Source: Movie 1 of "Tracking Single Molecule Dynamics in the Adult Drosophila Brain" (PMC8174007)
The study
The authors adapt single-particle tracking photoactivated localization microscopy (sptPALM) to whole brains dissected from adult female Drosophila, to follow individual molecules of the presynaptic SNARE protein syntaxin1A (Sx1a), and test how neural stimulation and general anesthetics affect their mobility.

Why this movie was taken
It is part of the basic description of the method. Sx1a is tagged at its C terminus with the photoconvertible protein mEos2 and expressed in all neurons. The live brain lies in HL3.1 saline, lightly compressed under a coverslip. A weak 405 nm laser converts a few mEos2 molecules at a time from green to red, and a 561 nm laser images the red form under oblique (HILO) illumination with a 100x objective. It is a single greyscale panel: bright spots are red-channel signal, mainly converted mEos2, although autofluorescent material can also give spots. Exposure was 30 ms per frame; the file has 500 frames. No clock or scale bar is visible. The exact genotype, brain region and temperature of this clip are not stated.

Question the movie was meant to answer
Can individual tagged Sx1a molecules be picked out in intact brain tissue, and how do the spots behave from frame to frame?

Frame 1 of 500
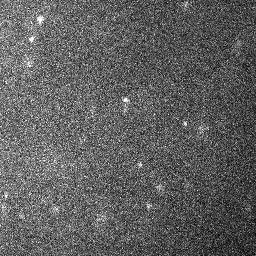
Syntaxin1A sits in the neuronal plasma membrane, anchored by one C-terminal transmembrane helix, so the mEos2 tag should project outside the cell. Its cytoplasmic SNARE motif zippers with SNAP25 and vesicular synaptobrevin to drive transmitter release. In other preparations, syntaxin alternates between free lateral diffusion and transient confinement in nanoclusters or in complexes with Munc18 and other SNAREs, so its mobility reports how engaged it is. Expression is pan-neuronal, so tagged molecules should populate axonal as well as synaptic membrane. Weak photoconversion keeps most of them invisible in the red channel, and the experiment asks whether the few converted ones can be followed until they go dark.

At this moment the visible pool is sparse: roughly a dozen spots stand well apart in the neuropil or cell-body tissue, which the frame cannot distinguish. Several are compact, as expected for single emitters near focus. Others are dim and spread, probably molecules above or below the focal plane or ones moving during the 30 ms exposure. The closely paired signals near the centre could be two molecules or one local cluster. The diffuse haze, stronger on one side, is probably out-of-focus tissue fluorescence or uneven illumination. One frame cannot establish mobility or single-molecule identity, and a persistent spot could be autofluorescence; abrupt one-step disappearance would favour single mEos2.

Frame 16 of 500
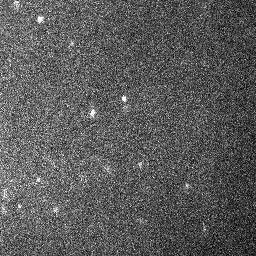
Over about half a second, if acquisition was continuous, the visible syntaxin1A pool turned over while several emitters held their places. This probably reflects weak photoconversion lighting new mEos2 tags as others bleach, enter dark states or leave focus. The compact neighbour of the brightest upper-left emitter was present early, then gone between samples without drifting. Such abrupt loss fits a single fluorophore, though intermediate exposures are missing. Another emitter, right of centre, dropped out, returned and vanished again, suggesting blinking.

The upper-left emitter and the central pair barely moved, consistent with confined syntaxin but also with autofluorescence. The dim signal left of centre repeatedly brightened and faded in place, so blinking, a second emitter or axial movement is possible.

Toward the lower left, one emitter held still, then a spot appeared a short distance away and also stayed put: either a rapid hop between confined sites or, equally plausibly, one molecule replacing another.

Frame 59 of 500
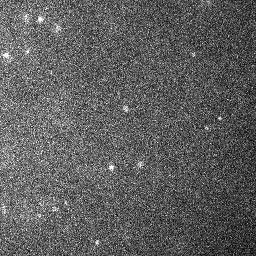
Conversion and loss of mEos2-tagged syntaxin1A are roughly in balance over these 1.3 s: emitters vanish and others appear, yet the visible pool stays sparse enough to resolve. The compact upper member of the central pair went dark and did not return, while its dim neighbour flickered in place and later brightened, so they are probably separate emitters.

The clearest event is sustained diffusion of one molecule. Near the bottom edge a compact emitter stayed lit for about 1.2 s and wandered, ending some two to three spot widths above where it lit. It was visible in nearly every exposure and each step was small, which makes a relay of different tags unlikely; the stationary upper-left and below-centre emitters rule out tissue drift. Syntaxin moving along a stretch of neuronal membrane would do this.

Other molecules were less mobile. A newly lit emitter at right held its site for about 0.4 s, as a confined molecule would. The left-of-centre emitter jittered in place for about 0.6 s, blinked off for two exposures, then slid about two spot widths in one direction over 0.35 s and was lost, suggesting release from confinement, though replacement during the dark gap is possible.

The bright upper-left emitter's unbroken presence strengthens the case for autofluorescence or several tags.

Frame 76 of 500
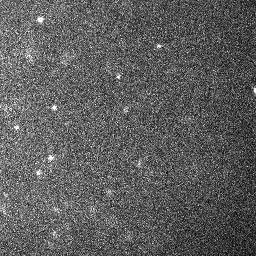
The visible syntaxin1A pool has largely renewed itself in about 0.5 s, with mEos2 conversion keeping pace with loss. Of two neighbouring emitters at right, one was lost within a few exposures while the other held its site for nearly 0.3 s, then also vanished, as expected of independently bleaching or blinking tags. Several compact emitters then lit up on the left.

Near the upper left, an emitter lit beside a second, short-lived one, stayed within about half a spot width for some 0.15 s, then moved steadily about two spot widths away over the next 0.15 s before the signal dimmed and spread. It was lit in every exposure of the move, so this is probably one syntaxin leaving a confined spot and then the focal plane; the steady bright neighbour rules out drift. Left of centre, one site repeatedly relit, suggesting blinking or several tags. It stayed faintly visible when a compact emitter appeared nearby, favouring separate molecules over a hop.

The dim central site and the brighter below-centre site persist alongside the upper-left emitter, so any of these could be autofluorescence or multiply tagged clusters.

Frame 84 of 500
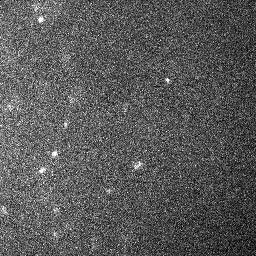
Two neighbouring syntaxin1A emitters at lower left stayed lit for the whole 0.24 s and moved independently, behaviour expected of molecules diffusing within restricted patches of membrane. The upper one shifted by about a spot width early on, elongated during the shift, then only jittered; the lower one wandered down and back with a slight net displacement. A compact emitter above them held still, so tissue drift cannot explain this. A close handover between tags remains possible.

That stationary emitter was bright one exposure before the end, then gone without drifting or spreading. This is the cleanest sign so far of a single mEos2 molecule bleaching or entering a dark state, carried by syntaxin that was probably confined. Two compact emitters farther right also disappeared, while a new one lit up there and held its site for at least four exposures, so turnover continues.

The persistent dim emitter below centre brightened and broadened, possibly because a second tag lit up beside it.

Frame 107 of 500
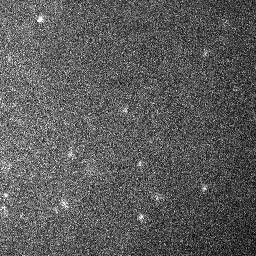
Syntaxin1A tags are still converting and going dark in rough balance, and over this 0.7 s nearly all the bright emitters were replaced. Of the two lower-left emitters, the upper vanished within four exposures, while the lower barely moved for about 0.3 s and was then lost. Their separate endings strengthen the two-molecule reading, and the lower syntaxin's wandering may have been brief. The compact emitter right of centre stayed lit for about 0.33 s but did not hold its site: it crept about a spot width to one side over some 0.2 s and then settled until it went dark. The below-centre and upper-left emitters stayed put meanwhile, so this is probably slow diffusion of a single tagged syntaxin within a small patch of membrane.

The dim emitter below centre shrank back to a compact spot, which supports a second tag having lit beside it and then gone dark.

Near the right edge, one emitter began diffuse, sharpened and then dimmed in place, possibly syntaxin moving through the focal plane, though blinking or handover could look similar. Left of centre, a broad, dim emitter shifted by up to two spot widths within two exposures, then stayed; this could be syntaxin moving out of focus.

The upper-left emitter persists, still suspect as autofluorescence or several tags.

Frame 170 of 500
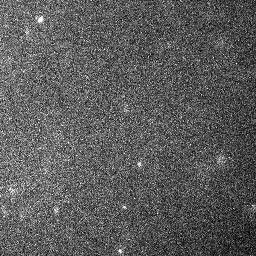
The visible pool now divides into two classes by lifetime, which helps separate single syntaxin1A molecules from other signals. Across these 1.9 s, compact emitters at right, at left of centre and near the right edge were each lit for only about 0.1-0.3 s. That suits individual mEos2 tags bleaching or blinking, although fast diffusion out of focus could also end them. Loss ran ahead of conversion for a while, leaving only about eight spots near the middle of the interval.

One short-lived molecule showed clear motion: an emitter near centre lit, held still for three exposures, then moved about two spot widths over 0.12 s, turned back and was lost. It was lit in every exposure while its below-centre neighbour stayed fixed, so this is probably a diffusing syntaxin, neither drift nor a replacement.

The upper-left, central and below-centre emitters, and a dim lower-left one, stayed put throughout. A single mEos2 is unlikely to last this long without bleaching, so autofluorescence or clusters of confined syntaxin become more likely. The lower-left site outlasted its brighter neighbour, which shows they were separate.

At far left, a spot lit, dropped out, held one place for about 0.4 s, then relit about a spot width away and wandered for about 0.5 s before it disappeared. Dark gaps separate these episodes, so one blinking syntaxin and several molecules are equally plausible. Broad spots now at right are probably defocused molecules.

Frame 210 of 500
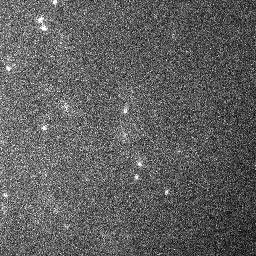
Fresh conversion of mEos2 raised the lit syntaxin1A pool from about nine spots to about fourteen, and single, apparently confined molecules stayed lit longer than the earlier split into two lifetime classes allowed. A newly lit emitter beside the persistent upper-left one held its site in every exposure for about 0.8 s. A second spot lit closer to the persistent emitter while the first was still shining, so these are two molecules and no hop occurred; the second then moved about two spot widths past the persistent emitter in 0.15 s.

At far left, another site was lit for most of the last 1 s with brief dropouts, as a blinking molecule or several tags in one place would be.

Below the persistent below-centre emitter, a compact neighbour moved about one and a half spot widths toward it over some 0.4 s, then stayed put. It was lit in every exposure, so this probably reflects one syntaxin diffusing slowly and then settling; the fixed emitter rules out tissue drift.

The central site, mostly faint, brightened twice with slight displacements, which favours tags lighting in or near a cluster over steady autofluorescence alone. The long-lived lower-left site dimmed by about a third in place without going dark, consistent with some of several tags bleaching or with slight defocus. The upper-left emitter persists.

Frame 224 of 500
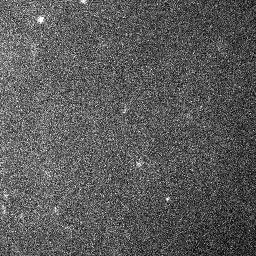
Loss of lit mEos2 tags outpaced new conversion over about 0.4 s, leaving roughly half as many spots, probably a chance dip in a small pool. The compact neighbour below the persistent below-centre emitter went dark within one exposure, without a visible shift.

Syntaxin1A moved within small areas at two sites. A compact far-left emitter, lit only shortly before this interval, held nearly still for about 0.1 s, then moved steadily by more than a spot width over some 0.15 s and was lost. It was visible in every exposure of the move, so a diffusing molecule is more likely than a replacement, but its total lit time of under 0.4 s is too short to call this release from long confinement. The lower-right emitter crept nearly two spot widths in one direction while dropping out and returning, as a slowly diffusing, blinking molecule would. The upper-left and below-centre emitters stayed put, ruling out tissue drift.

The central site faded, relit about a spot width away for six exposures, then glowed faintly near its original position. This strengthens the case for several tags in or near a cluster, without excluding short-range movement.

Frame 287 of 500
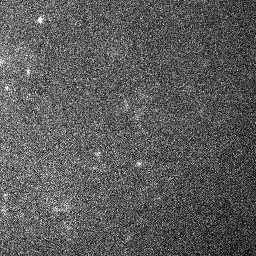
The dip in lit syntaxin1A was temporary: over about 1.9 s, fresh mEos2 conversion refilled the pool within some 0.6 s, before loss thinned it again. This supports chance fluctuation rather than exhaustion of convertible tags.

The main event lies beside the persistent upper-left emitter, where a bright neighbour stayed lit in every exposure for about 0.9 s and wandered within about three spot widths. It swung around one side, came into contact with the persistent emitter, so that the two could not be resolved for about 0.1 s, moved away again and returned before it was lost. Unbroken small steps after the first few exposures suggest one syntaxin diffusing in a small area of membrane. It was not captured at the persistent site, so the contact may be mere overlap in projection.

The lower-left neighbour and one at the bottom edge instead held within about a spot width for some 0.9 s and 0.7 s, as confined molecules would, before disappearing. A compact emitter at right became dim and broad for about 0.15 s, then sharpened again before it was lost, possibly passing through the edge of focus.

The faint lower-left site remained visible after its neighbour vanished. One at far left brightened and faded in place, favouring relit or multiple tags. The upper-left and below-centre emitters stayed fixed, ruling out tissue drift.

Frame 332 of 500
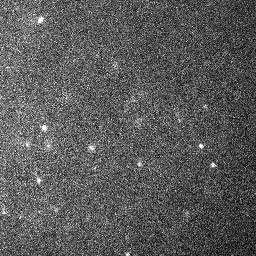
Photoconversion of mEos2 outpaced loss only at the end of these 1.35 s. The lit pool stayed small until several compact emitters appeared at left and right within about 0.2 s, probably by chance, although a change in laser activation cannot be excluded. Their spacing lets them be resolved singly.

Some syntaxin1A was probably confined. The far-left emitter stayed near its site for about 0.7 s before it was lost, and a lower-left one newly lit near the middle of the interval has kept its place for about 0.5 s. At lower right, by contrast, one emitter lit diffuse, sharpened while moving two to three spot widths over about 0.2 s, then disappeared. About half a second later a spot lit within about a spot width of that path and crept nearly two spot widths while dimming. Each episode looks like a slowly diffusing syntaxin; whether it was the same molecule cannot be told across the dark gap. Above it, a broad signal tightened, shifted slightly and broadened again before fading; syntaxin crossing the focal plane or overlapping molecules could do this.

The below-centre emitter stayed lit and fixed with no fluctuation beyond exposure noise, so its behaviour does not separate clustered tags from steady autofluorescence. The upper-left emitter never went dark.

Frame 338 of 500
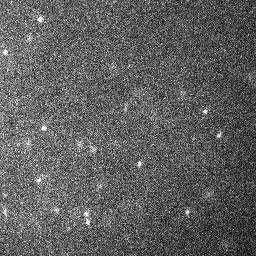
With exposures now about 30 ms apart, the dark intervals of mEos2 can be followed directly, and they help separate blinking from movement of syntaxin1A. At lower right, the relit site brightened, went dark for two exposures, then returned in place, probably one confined molecule or a cluster with several tags. A compact emitter at left nearly vanished for one exposure and recovered in place. Two bright emitters at right were lost in the same exposure without shifting or dimming first, as expected of single-step bleaching or entry into a dark state.

Just above them, one emitter brightened, moved slightly up, then back down by about two spot widths over 0.09 s, consistent with a diffusing syntaxin. Fixed sites elsewhere exclude tissue drift.

Toward the bottom left, two adjacent emitters lit together. The lower held its site for five exposures while the upper disappeared and returned, so they are probably separate confined molecules. The persistent upper-left emitter was unchanged.

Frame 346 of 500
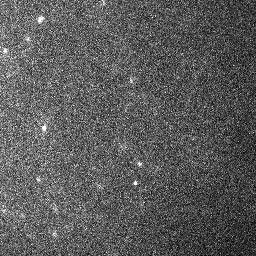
Loss of lit mEos2 outran conversion again over about 0.24 s, undoing the recent burst, mostly by emitters going out near where they last sat. The lower of the two emitters at right was bright one exposure after the start, then lost. The upper dimmed, recovered within about half a spot width, and disappeared too, so its syntaxin1A stayed local. The blinking lower-right site went dark and did not relight. In the bottom-left pair, the lower emitter was lost first and the upper brightened before vanishing, strengthening the two-molecule reading.

A new emitter beneath the below-centre one held its site for at least 0.15 s, as confined syntaxin would. Left of centre, two broad signals drew closer, then one sharpened and faded, possibly syntaxin crossing focus or overlapping tags.

Near the upper-left emitter, a bright neighbour about four spot widths away was lit for two exposures and then gone. The persistent emitter neither brightened nor changed shape as it was lost, so bleaching or a dark state is more likely than a hop onto a cluster.

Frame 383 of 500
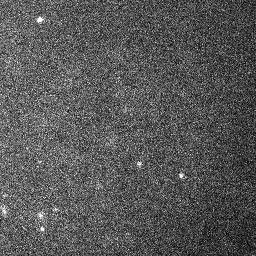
The syntaxin1A pool kept renewing over about 1.1 s, with mEos2 loss slightly ahead of conversion by the end. At left, the bright emitter went dark for six exposures, relit in exactly the same place, stayed lit in every exposure for about 0.7 s, then was lost. That fits a confined molecule blinking, or several tags at one site.

Mobility again looks mixed. Higher up, one emitter jittered within a spot width for about 0.3 s, moved one to two spot widths over 0.12 s, came partly back and disappeared, all in consecutive exposures. At far left, another wandered for about 0.5 s, dimmed for a single exposure, then settled about two spot widths away; with so short a gap one syntaxin is more likely than a replacement. Near the lower-left edge, the newest emitter also moved about a spot width while the faint site beside it stayed put.

Next to the persistent upper-left emitter, a neighbour lit, drifted slightly away, then came within about three spot widths over 0.1 s and was lost. Syntaxin wandering near this site explains it, but nothing shows it joining a cluster. The below-centre emitter remains fixed, excluding tissue drift.

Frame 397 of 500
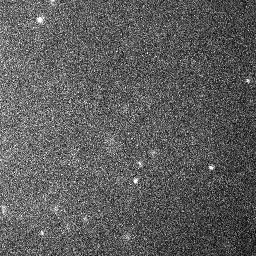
Photoconversion of mEos2 about kept up with loss over roughly 0.4 s, and one syntaxin1A kept wandering. The lower-left emitter moved about one and a half spot widths away from its neighbour over the first 0.2 s, then came back by about a spot width. It was lit in every exposure, so this is probably one molecule diffusing back and forth in a narrow patch of membrane. The neighbour itself flickered in place and went dark, while the faint site beside them held still, so these were separate emitters and the tissue did not drift.

At right, two sites blinked. The emitter right of the below-centre one faded, vanished, relit in place, then was lost; another farther right nearly vanished and recovered at its original site. Each fits one confined, blinking molecule or several tags.

Left of centre, one signal sharpened briefly, dimmed over about four exposures and was lost, while another nearer centre broadened into a dim patch that stayed visible, probably syntaxin out of focus. Emitters newly lit near the right edge and beneath the below-centre one replenished the pool.

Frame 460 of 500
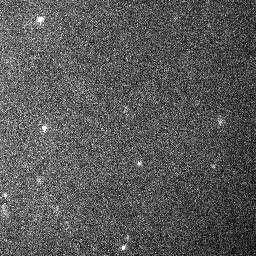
Syntaxin1A tags kept converting and bleaching over about 1.9 s, with a lull in the middle, and relighting near old sites became a recurring pattern. At far left, an emitter just above the faint persistent site faded and brightened in place. The farther-right site shifted about a spot width, went dark for about 1 s, then glowed dimly within about half a spot width of its old position. Above it, another site lit intermittently. Long-lived mEos2 dark states or several tags in one cluster could explain this, so these spots cannot be counted as separate molecules.

The right-edge emitter held still for about 0.7 s before it was lost, as confined syntaxin would. The lower-left emitter instead kept moving: in the first 0.3 s it travelled more than two spot widths toward its relit neighbour, lit in every exposure, and was then lost. That makes it one diffusing molecule rather than a new tag.

The dim bottom-edge site stayed fixed as a compact neighbour lit beside it, so they are separate. The upper-left, central and below-centre sites persist, excluding tissue drift.

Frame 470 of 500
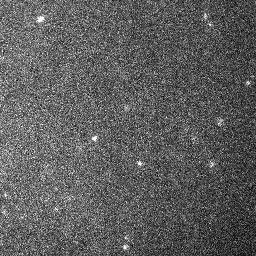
Loss and renewal of the lit syntaxin1A pool came in quick succession over about 0.3 s. The left emitter, a newly lit neighbour diagonally above it and a compact emitter below all went dark within two exposures, after holding their sites. This fits independent bleaching or blinking of confined mEos2-tagged molecules. New tags then lit at far left, left of centre and along the right side.

The newest left-of-centre emitter brightened and held its site for at least 0.09 s, and one at the right edge did so for at least 0.15 s. At far left, one spot disappeared before another lit several spot widths away; replacement is more likely than a long jump, though fast diffusion cannot be excluded. At upper right, one emitter held its place as a second appeared beside it, so they are separate.

The lower-right site dropped out and relit nearby. The below-centre site stayed bright and fixed, without dimming beyond exposure noise. The unmoving upper-left site likewise excludes tissue drift.

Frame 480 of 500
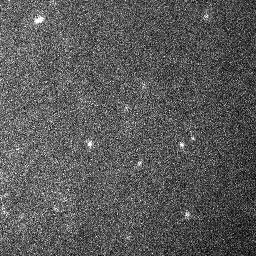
Slow syntaxin1A movement is unusually clear in this interval of about 0.3 s. The left-of-centre emitter stayed lit in every exposure: it was almost still for about 0.2 s, then moved off steadily and ended nearly two spot widths away, with most of the shift in the last 0.12 s. A membrane molecule loosening from confinement would do this, and because no exposure is dark a tag handover is unlikely. The central and below-centre sites did not shift, excluding tissue drift.

Elsewhere mEos2 kept turning over. The compact right-edge and far-left emitters were bright, then lost within two exposures, probably by bleaching or entering a dark state. At left, a broad signal lit above a compact one and faded in place for at least 0.1 s after its neighbour vanished, suggesting a separate, defocused molecule.

The lower-right site dropped out, relit in place and was lost again. At right, a new emitter held its site while the dim one beside it sharpened. The upper-left emitter brightened and elongated, probably as another tag lit against it.

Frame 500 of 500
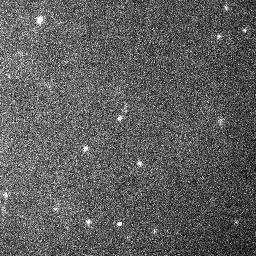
Over these last 0.6 s, two mEos2-tagged syntaxin1A emitters probably diffused slowly within confined areas. The left-of-centre one took another short step, held nearly still for about 0.4 s, then moved again, ending about a spot width from its start. Near the bottom, a newly lit emitter shifted upward by nearly two spot widths, back, then up again, while its neighbours on both sides held still for over 0.3 s. That contrast excludes tissue drift and suits syntaxin exploring a small membrane patch; both emitters were lit in every exposure, so tag handover is unlikely.

Conversion now outpaces loss. The lower-right and right-hand emitters were lost, but others lit at upper right, one holding its site for about 0.5 s. At right, a compact emitter disappeared and a broad one lit elsewhere, more likely replacement than a jump. The upper-left site became compact again, supporting a transient second tag, then brightened and elongated once more in the last 0.2 s.

Individual emitters are thus resolvable in this tissue to the end, but relighting and long-lived sites mean not every spot is a new molecule.

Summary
Syntaxin1A, held in the neuronal membrane by one transmembrane helix, was made visible a few molecules at a time. Weak photoconversion lit some mEos2 tags while others bleached, entered dark states or left focus. Over about 15 s (500 frames of 30 ms, if continuous), conversion and loss balanced on average: about eight to fourteen spots were lit at once, thinning near 4, 6.7, 9 and 13 s, rising near 5.5-6 and 10 s, with no overall decline.

Most compact emitters stayed lit for only 0.1-0.6 s, many holding their sites as confined syntaxin would. Others clearly moved. The best examples were lit in nearly every exposure and travelled about two to three spot widths: at the bottom edge (0.6-1.8 s), beside the upper-left site (7.0-7.9 s), at lower left (11.2-12.2 s) and left of centre (14.0-15 s). In the study's fixed-tissue movie, spots turn over in the same way, but similarly bright ones spread far less: the typical displacement over 0.12 s is about 0.4 spot width here and 0.15 there. The movement is therefore mostly real rather than tag handover or localisation error.

Sites at upper left, centre, below centre and lower left were present from the first frame to the last. They exclude appreciable tissue drift, but may be tag clusters or autofluorescence.

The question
Largely answered. Well-separated spots are resolvable throughout (frames 1, 107, 397, 500), and many behave like single tags. Abrupt loss without drift is clearest in frames 76-84 and 332-338; blinking in place appears in frames 332-338 and 383-397. From frame to frame, most emitters stay local, a minority wander by one to three spot widths (frames 21-60, 235-264, 374-407, 467-500), and turnover is continual.

Single-molecule identity is not proven: persistent and relit sites may be autofluorescence or several tags. Fast diffusers could blur or escape detection, so apparent confinement may be overrepresented. Without a scale, diffusion coefficients cannot be estimated here.

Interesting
1. At least nine places lit three or more separate times, some over 10 s apart (for example the left site in frames 145-149, 205-215, 332-349, 356-378 and 459-464). Returns to the same spot were some thirty times more frequent than chance positions would give. Single mEos2 molecules usually relight within about 0.1 s, with longer gaps sometimes seen (PMC3520911), so gaps of seconds favour several tags in a syntaxin nanocluster. Moderately sure, because long dark states and flickering autofluorescence remain possible, and fixed tissue shows the same returns. Test by imaging untagged brains, omitting 405 nm light and counting bleaching steps. The below-centre site differs: it only brightened slowly and otherwise stayed steady, so it fits steady autofluorescence at least as well as a cluster.

2. One emitter wandered around the upper-left site for about 0.9 s, touched it, left and returned (frames 235-264). This could be syntaxin exploring a membrane domain, perhaps near a release site. Low confidence: it was not captured, and spots lit around this site no more often than around other places on the same side of the field. Test by co-imaging Bruchpilot.

3. Some emitters seemed to switch between holding still and moving: the left-of-centre one (frames 467-500), one near the upper left (frames 60-70) and one above the left site (frames 350-368). In larval motor terminals syntaxin1A switches between immobile and mobile states, taken as moving in and out of nanoclusters (PMC5171881). The same may happen here, or it may bind and leave SNARE complexes or Munc18. Moderate confidence, as these tracks have no dark gaps. Test by state analysis of many tracks, against the fixed tissue, and with syntaxin mutants or NSF inactivation (comatose).

